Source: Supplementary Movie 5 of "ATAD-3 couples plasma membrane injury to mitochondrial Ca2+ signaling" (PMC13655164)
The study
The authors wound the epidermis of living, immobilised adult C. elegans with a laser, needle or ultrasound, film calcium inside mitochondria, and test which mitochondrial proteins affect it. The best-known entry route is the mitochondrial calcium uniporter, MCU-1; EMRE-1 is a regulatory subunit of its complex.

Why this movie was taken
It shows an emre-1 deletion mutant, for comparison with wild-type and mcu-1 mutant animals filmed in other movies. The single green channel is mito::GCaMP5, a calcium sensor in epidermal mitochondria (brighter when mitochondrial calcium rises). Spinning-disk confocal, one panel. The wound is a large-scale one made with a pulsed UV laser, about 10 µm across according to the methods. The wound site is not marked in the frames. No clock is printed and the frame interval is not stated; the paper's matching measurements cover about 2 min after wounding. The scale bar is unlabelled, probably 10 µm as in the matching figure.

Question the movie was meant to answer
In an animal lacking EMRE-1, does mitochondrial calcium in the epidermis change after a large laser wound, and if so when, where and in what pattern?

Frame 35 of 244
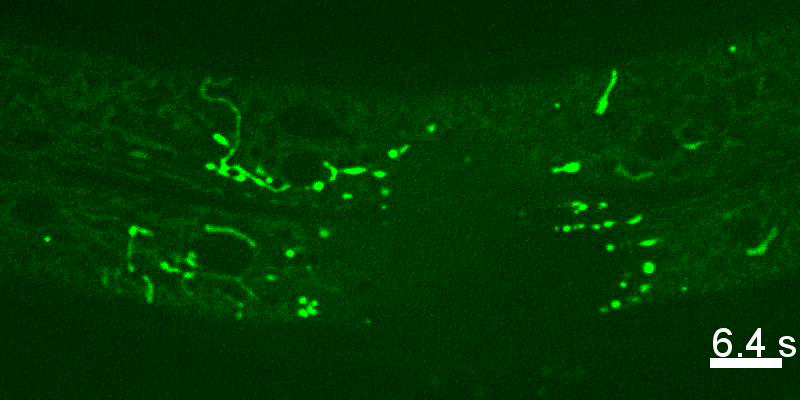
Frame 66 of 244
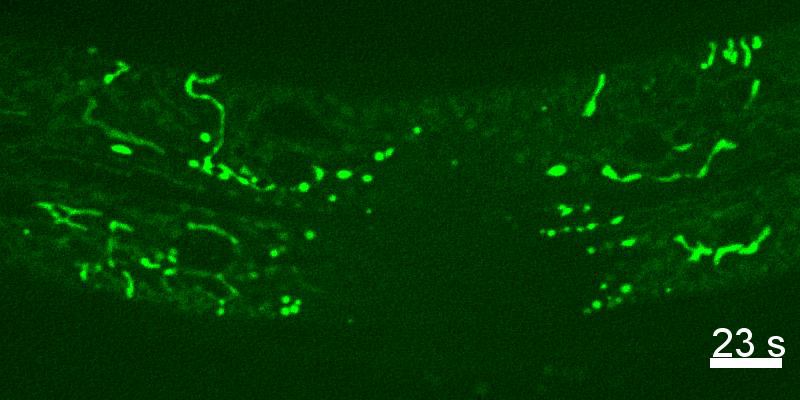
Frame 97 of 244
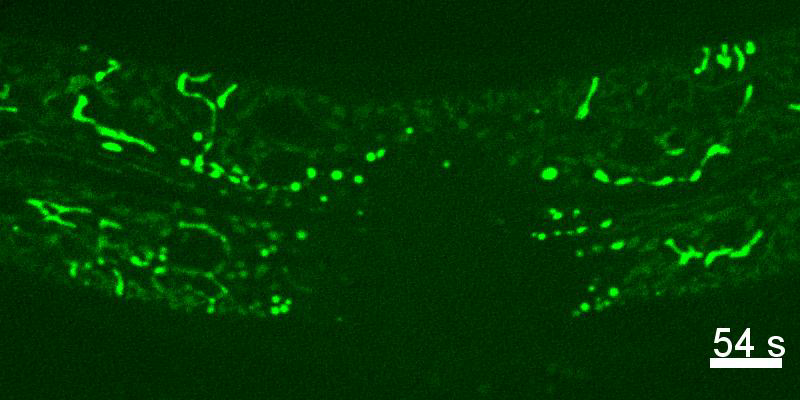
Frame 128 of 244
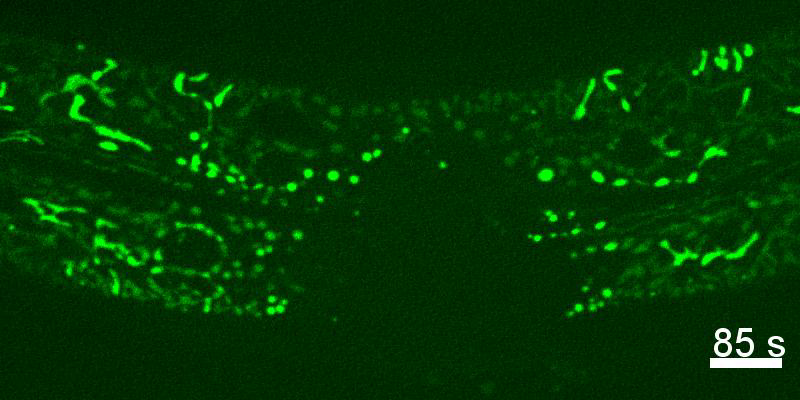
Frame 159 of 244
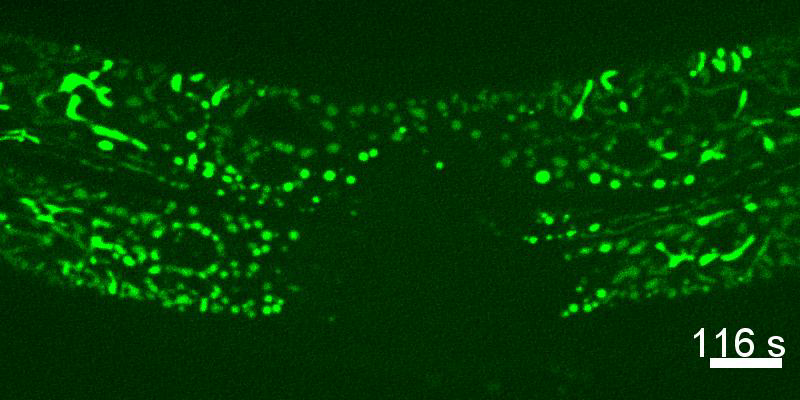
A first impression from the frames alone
Mitochondria in the bridge beside the cleared zone are among the last to load. Seen: the bridge lies a few micrometres from the initial bright rim, if the bar is 10 µm. Its small rounded mitochondria stay dim through about 110 s and become bright mainly in frames 160-174. Tubules about 25 µm from the opposite margin are bright by 13 s. This is the reverse of ordering by distance from the calcium source. Inference: these organelles may be depolarised, so they lack driving force for uptake. They may instead sit in cytosol where calcium is buffered or pumped out, or be resistant to membrane leak. The delay does not look like simple lack of exposure, because they are already rounded while dim, suggesting that some wound signal reached them.

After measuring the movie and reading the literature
Bridge mitochondria load late, but not last
In one emre-1 animal the mitochondria in the thin strip of tissue beside the wound do stay dim for most of the movie, but they brighten with the late majority rather than last, and that burst starts at about the same frame number in three different animals, which points to a change in the recording.

Limits first: there is one emre-1 movie, no matrix marker, potential dye or cytosolic calcium, and the main Fig. 1 image was not available. The proposed mechanisms cannot be tested here.

When worm skin is wounded, nearby mitochondria normally fill with calcium first. The first reader saw a strip of surviving tissue beside the wound whose mitochondria stayed dim while tubules farther away were bright, and suggested depolarisation, shielding or resistance.

The dim strip is real: 24 of 26 bridge mitochondria load at or after frame 143. It is not among the last. Of 427 tracked mitochondria, 401 lie outside the bridge and 42% of these load after the bridge median (118 s by the printed clock). The same-depth edge band has median 121 s and the upper half 120 s, and neither differs significantly. Among late loaders the bridge is slightly early, 119 and 124 s, and in the upper half late onset increases with distance.

Some measurements favour the first reader. The bridge is later than mitochondria at equal distance (median 106 s), a pool that includes the instantly loaded rim. It has fewer early loaders, 2/26 against 21/71 in the edge band and 40% of all others. The counts treat fragments of one tubule as separate, and neighbouring windows are as poor. Bright mitochondria just below the strip largely disappear within about 2 s; that survivors are therefore a selected set is untested. Rounding while dim is not special: micu-3 animals round within seconds and mcu-1 animals fragment normally.

Timing has its own problem. The steep rise begins at frames ~149-155 in 3 of 3 large-wound 244-frame movies, emre-1, mcu-1 and wild type. I infer a longer, unlabelled interval or a pause: frame counts fit blocks of 3, 50 and 100, drift restarts in emre-1 and the wild-type signal rebounds. Methods passages read do not say so, and Movie 1 shows no break, though it is a weak test. Loading order survives; seconds after about 110 s may not.

Focus loss is possible in the first 20 s, but the strip was in plane before wounding and its spots were normally sharp before loading.

In mcu-1, strips were judged only by eye, and some near-wound tiles load late, so no genotype contrast is claimed.

The source paper already describes delayed loading with spike-like early events in emre-1; its other emre-1 example shows no evident dim strip. What remains new is a weak deficit of early loaders in one strip of one animal.

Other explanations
The decisive tests for rivals 1-3 (potential dye, cytosolic calcium, constitutive matrix marker in the same emre-1 animal) cannot be run on this one-channel movie.
1. Depolarised bridge mitochondria (5%). For: nothing measured here. Against: they reach 249 grey with the rest. The paper's FCCP and TMRE results do not test this strip.
2. Local buffering, extrusion or lower exposure (10%). For: few early loaders, later than equal-distance pool. Against: equally poor windows beside it and no extra delay among late loaders.
3. Out of focus until ~110 s as full cause (5%). For: haze in frames 9-35. Against: in plane before wounding, normal spot width by frame 151. Early haze is not excluded.
4. Compartment effect: the strip lies across the lateral band from the ablation hole (15% as contributor). For: the lower-left late group climbs faster (4.4 per frame; others 2.1-2.8). It would apply to the whole upper half. Cell boundaries are not marked, so untested.
5. Rounding while dim as proof of a special loading block. Rounding while dim is seen by frames 106-153 (a check image). micu-3 animals also round near the wound within seconds, and mcu-1 animals fragment normally, so it is not specific.
6. Saturation or threshold artefact: same result from 90 to 180 grey.

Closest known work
Nearest: PMC13655164 (source; opened): same movie, same sparse-early then delayed response. Left over as new: only the weak early-loader deficit in the bridge of one animal (2/26, 21/71).
PMC7044169 (opened by passages): wounding rounds epidermal mitochondria within 50-70 µm over 5-10 min, and mcu-1 mutants fragment normally. Same: rounding without MCU-1. Differs: no emre-1 loading order.
PMC7855202 (opened by passages): review of wound calcium, MCU-1 uptake and mtROS; no spatial exception beside the wound in passages read.
PMC7696937 (not opened, search result): mitochondrial calcium in MCU-knockout worm pharynx; no wound.

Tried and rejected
Threshold sweep 90-180 grey: bridge not last at any level. Same-depth edge band: no onset difference. Equal-distance pool: bridge is later, which goes against my reading. Sliding window along the edge: early-loader deficit not unique to the bridge. Focus by texture and spot width: no gross defocus late; early haze possible. Duplicate frames: none. Gain or illumination step at frame 155: empty-area SD and mean nearly unchanged, so not favoured. Slope-break search on Movies 1, 6, 7: none near frame 153; Movies 6 and 7 are too short and Movie 1 is a weak negative. Runs that failed and were repeated: a check (missing values) as 20; a check (missing file) as 33. Not done: strip segmentation in mcu-1 and wild type; blind re-tracking; correction for fragments of one tubule counted separately.

